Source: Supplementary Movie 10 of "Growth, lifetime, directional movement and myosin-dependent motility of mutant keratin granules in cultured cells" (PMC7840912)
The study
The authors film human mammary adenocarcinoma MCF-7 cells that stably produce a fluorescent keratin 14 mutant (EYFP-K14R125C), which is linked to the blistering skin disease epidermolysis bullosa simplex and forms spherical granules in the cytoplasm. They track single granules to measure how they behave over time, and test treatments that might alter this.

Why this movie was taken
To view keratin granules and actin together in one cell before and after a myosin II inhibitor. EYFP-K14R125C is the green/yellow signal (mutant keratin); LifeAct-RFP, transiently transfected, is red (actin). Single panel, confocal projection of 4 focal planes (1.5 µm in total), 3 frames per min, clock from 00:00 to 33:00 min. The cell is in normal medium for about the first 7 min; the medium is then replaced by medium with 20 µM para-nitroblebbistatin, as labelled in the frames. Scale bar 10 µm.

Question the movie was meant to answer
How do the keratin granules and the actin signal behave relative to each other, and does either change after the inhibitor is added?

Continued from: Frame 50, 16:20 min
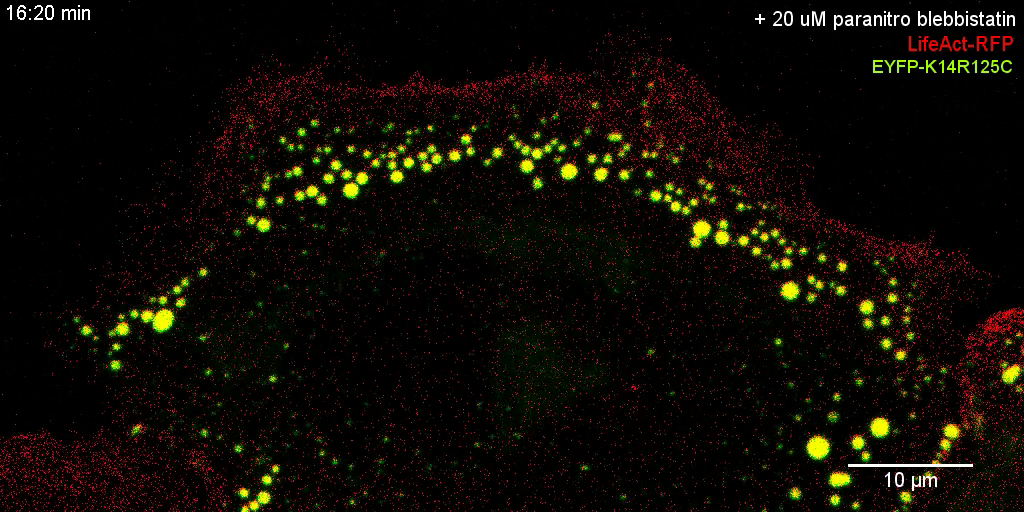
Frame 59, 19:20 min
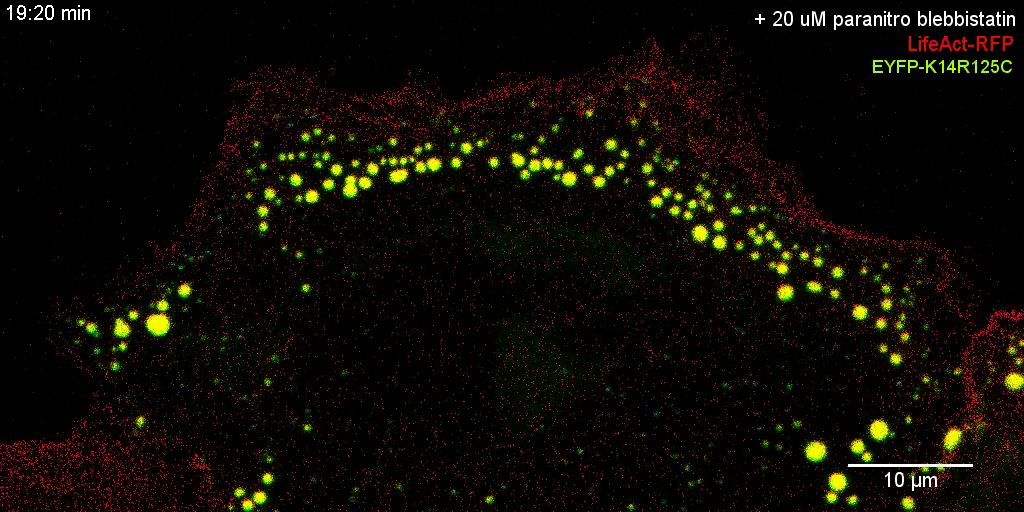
About twelve minutes after the inhibitor was added, the mutant keratin granules still drift inward, but now slowly enough to strengthen the case for reduced transport. Most clearly trackable granules at the front and right flank move only about 0.4–0.8 µm in three minutes, while some large left-front ones barely move. The fastest outer granules earlier covered about 1 µm in 80 seconds. Less myosin pull on inner actin could explain this, with polymerisation sustaining the remaining flow, but without an untreated control, light stress or gradual slowing cannot be excluded.

The actin margin remains lively. The neighbour's lobe collapses into a bright fold within 20 seconds, then spreads again; the right-flank sheet narrows and re-expands behind a thin LifeAct-RFP rim; and the middle of the front retracts by about 1 µm between protruding corners. Curved edges therefore persist despite treatment, so they need not report strong contractility.

Fusion continues: a left-end granule joins its large neighbour, which rounds up, and a chain in the lower right forms one elongated body around 18:40.

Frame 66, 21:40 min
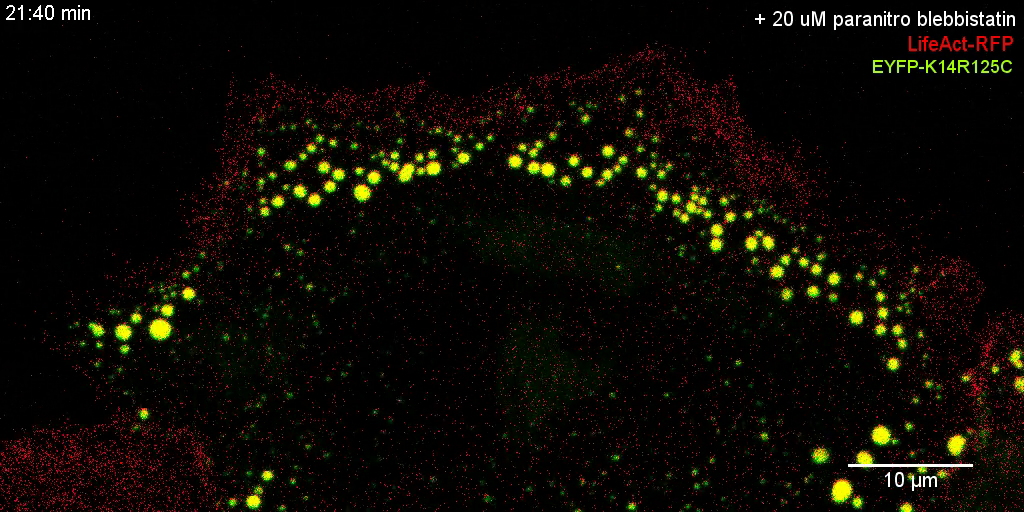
The arc keeps losing its innermost keratin granules about 14 minutes into myosin II inhibition, as it did before treatment. Large granules along the inner edge, at the right front, on the right flank and in the lower right, shrink and dim over two minutes, one almost vanishing, while nearby granules stay bright; the right-flank one falls from about 1.2 to 0.85 µm. Loss at the inner end of the transport path fits earlier work, in which peripheral mutant keratin particles move inward and disappear at the edge of the inner filament network (PMC7177522). Rising out of the slab where the cell thickens remains possible, since faint deeper specks also become visible.

Drift stays slow: most clear granules move about 0.3–0.6 µm in 140 seconds, and mean speed is about 0.27 µm/min, so reduced transport looks consistent, though still uncontrolled.

Actin keeps protruding. The concave right flank spreads a sheet, then a rounded LifeAct-RFP lobe that persists; the left flank widens by about 2 µm, while the neighbour's bright fold disperses.

A left-front pair fuses by 20:00 and becomes round within about a minute, and a smaller lower-right pair also joins, again without needing full myosin activity.

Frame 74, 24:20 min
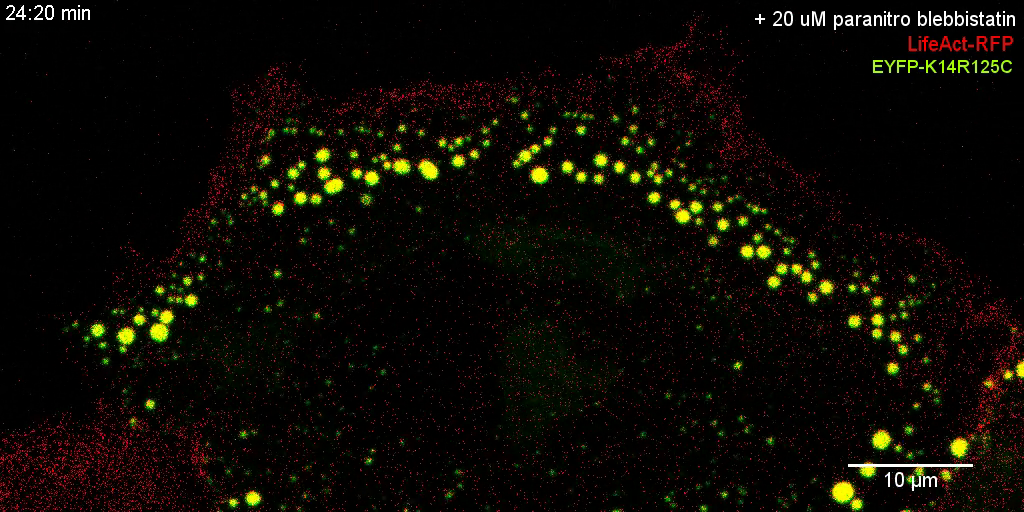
Mutant keratin granules continue to be lost at the inner edge of the arc while small ones keep populating its outer edge, as expected if the granule cycle runs on about 17 minutes into myosin II inhibition. A large left-front granule shifts slightly along the arc, then shrinks from about 1.3 to 0.9 µm and dims to a remnant, and a lower-right one fades out within about 100 seconds, each beside neighbours that stay bright. That strengthens the dissolution reading, although an upward shift out of the slab still cannot be excluded. Faint granules line the outer right front, probably recent assemblies.

Inward drift in 160 seconds is typically 0.5–0.6 µm, at most about 1 µm, on the right front and right flank, but only 0.3–0.4 µm at the left front and left end. Transport is thus uneven and far from blocked, yet the mean speed, about 0.28 µm/min, stays below the untreated values.

The right-flank actin lobe collapses within 20 seconds, then a broad sheet spreads there behind a curved LifeAct-RFP rim. The front dips, re-advances and gains a denser rim, while its right corner sends out a point.

A front pair fuses by about 23:00 and soon rounds up.

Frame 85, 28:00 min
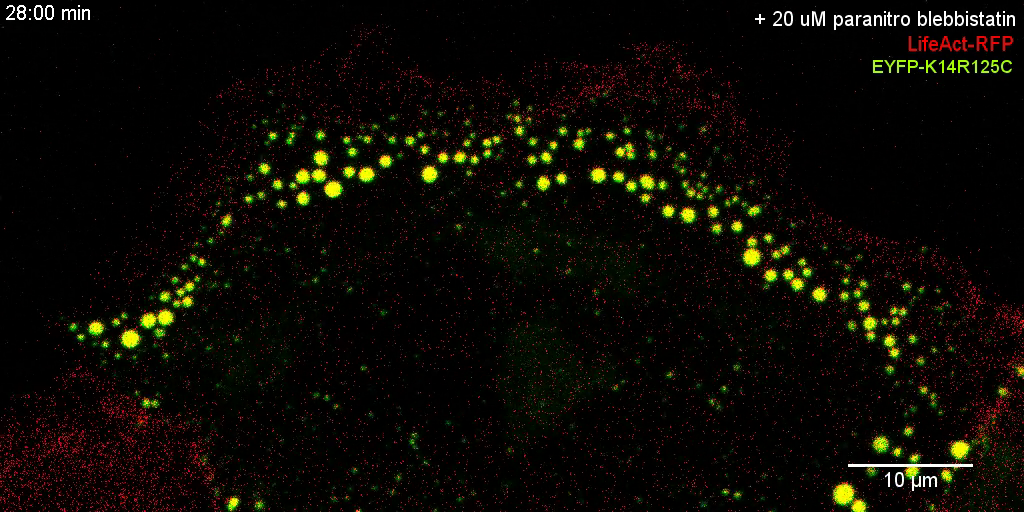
Large granules keep being removed at the inner edge of the arc while smaller ones follow them inward, about 21 minutes into myosin II inhibition. The largest at the left end dwindles from about 1.4 to 0.8 µm over some three and a half minutes, almost in place, and a large left-front one disappears within about two minutes. Beside each, large granules stay bright. Such selective, gradual loss favours dissolution over a general focus shift, and it resembles the losses seen before treatment in size and duration. A front granule also shrinks while still drifting inward, so disassembly can overlap with transport.

Inward drift persists: several right-front granules move about 1 µm in 220 seconds and many left-front ones only 0.2–0.4 µm. Mean speed is about 0.24 µm/min, below every untreated stretch, so the slowing is sustained.

Actin still spreads and folds without full myosin activity. The front rim thins, re-forms, then extends a pointed sheet several micrometres outward, while the left flank fills in.

A large right-flank pair fuses by about 26:40 and rounds up, so coarsening and loss proceed side by side.

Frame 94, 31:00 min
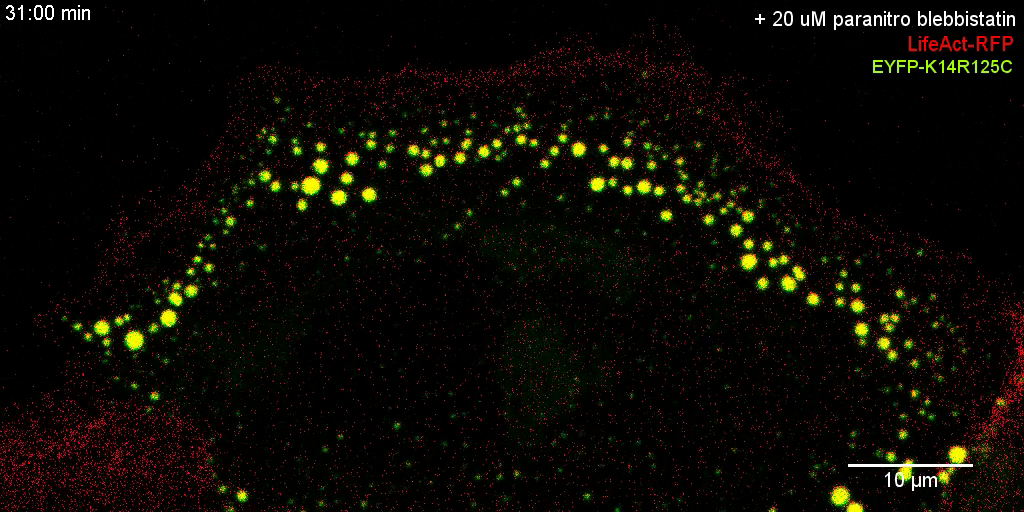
The inner granules keep being lost about 24 minutes into myosin II inhibition, and one large granule at the left front makes a fast run. It moves about 1.6 µm inward, mostly between 29:00 and 30:40, while its large neighbour moves 0.7 µm and another nearby stays put and shrinks. Full contractility is therefore not needed for fast inward movement by a single granule. Transport as a whole has not sped up: most right-side granules move 0.5–1 µm in three minutes, and mean speed across the arc, about 0.23 µm/min, is well below the untreated values. So different from its neighbours, the run is more easily explained by a local pull or release than by bulk flow.

Two inner granules at the middle of the front, one at the right front and one in the lower right fade away within about two minutes beside bright neighbours, again favouring dissolution.

Pairs at the left front, front and right flank still fuse and round up, the smaller ones within about a minute.

At the edge, the pointed sheets give way to a smooth front that then builds a denser LifeAct-RFP rim, and the left flank spreads outward. The granules go inward regardless.

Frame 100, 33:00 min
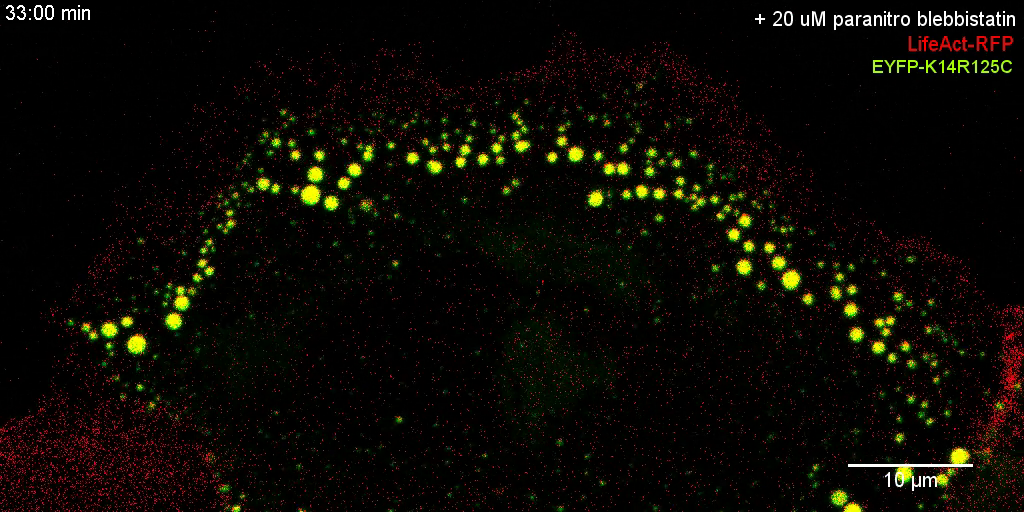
The mutant keratin granules are still moving, fusing and disappearing about 26 minutes into myosin II inhibition, so no stage of this cycle seems to require full contractility. Most move about 0.4–0.8 µm inward in two minutes, and mean speed is about 0.27 µm/min, still below every untreated stretch: transport is slowed, not stopped.

One large inner granule at the right front jumps about 0.8 µm in the last 20 seconds, unchanged in brightness, while its neighbours barely move. Bulk actin flow should shift neighbours together, so a tether may have released or another transport system acted briefly.

The large left-front granule that had made the fast inward run shrinks slowly, then within 20 seconds becomes a dim, ragged remnant among faint specks. Break-up during dissolution would explain this better than simple defocus. An inner right-front granule also fades.

Pairs at the front and right flank fuse and begin rounding up. Meanwhile, the dense LifeAct-RFP front rim disperses as thin sheets advance past it, and the left flank spreads. Polymerisation probably drives this protrusion, which again moves opposite to the granules.

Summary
Mutant keratin 14 cycles through this cell as fluid-like granules instead of forming an extended filament network. Small granules appear behind the actin-rich margin, drift inward fastest near the edge, enlarge by fusion, slow, and are lost at the arc's inner edge.

Before the inhibitor (00:00–07:00), mean granule speed was about 0.4 µm/min, falling from 0.48 in the first minute to 0.33–0.37 in the last stretches, while LifeAct-RFP ruffles spread and collapsed much faster, often in the opposite direction. Slower retrograde actin flow probably carries the granules, though this movie does not resolve it. In other mutant keratinocytes, actin disruption almost stopped this movement (PMC7177522).

The medium exchange shifted the specimen by 07:20. From 08:40 granules moved at about 0.26 µm/min to the end, roughly a third slower, with exceptions such as one fast run at the left front (29:00–30:40). Fusion and rounding persisted to 33:00. Large inner granules shrank over two to four minutes and vanished beside bright neighbours, both before (02:00–05:00) and after treatment. Actin sheets kept protruding. The arc stayed near its original place, as supply at its outer edge and loss at its inner edge would allow.

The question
The movie answers in large part. Granules and actin occupy adjacent zones, with granules just behind the LifeAct-rich edge, and their movements are largely uncoupled: granules move inward while the edge advances (03:00–04:20, 07:00, 31:00–33:00). LifeAct-channel signal inside granules stays nearly constant while the cell's LifeAct falls to a third, so it is probably EYFP bleed-through, not an actin coat.

After the inhibitor, granule transport slows but is not blocked. With shared movement removed, speed fell from 0.28–0.40 to 0.16–0.25 µm/min, ranges that do not overlap; the authors report a 27.8% reduction in track speed. By the same measurement, an untreated cell in the study kept its speed for an hour and another treated cell dropped from 0.35 to 0.23 µm/min. Fusion, loss and protrusion continue without an obvious change. LifeAct fades smoothly from the first frame, with no step at treatment, so bleaching may explain the fainter late rims, though actin loss is not excluded. The short, already declining baseline, lack of a vehicle control and lack of proof of myosin II inhibition limit how much slowing can be assigned to the drug.

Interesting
1. Granules fuse like viscous droplets: small pairs round up within tens of seconds, large ones over a minute or more, with and without inhibitor. I am fairly confident they are deformable, less so that they are true liquids. Photobleaching half a granule and plotting relaxation time against size would test this.

2. Large granules shrink from about 1.2 to 0.7 µm over two to four minutes at the inner edge, before and during inhibition, and one became a ragged remnant near 33:00. A local disassembly signal could act there; p38 kinase is described as a regulator of keratin aggregate formation and disappearance (PMC7177522). I am moderately confident of dissolution, but the 1.5-µm slab cannot exclude exit from focus. Full-depth imaging with kinase or phosphatase inhibitors would test both.

3. Two inner granules outran their neighbours: one moved 1.6 µm between 28:00 and 31:00, then broke down by 33:00, and another jumped about 0.8 µm in the last 20 seconds. Tether release or brief motor transport fits better than bulk flow. My confidence is low for two events. Faster imaging with labelled microtubules, then nocodazole, would help.

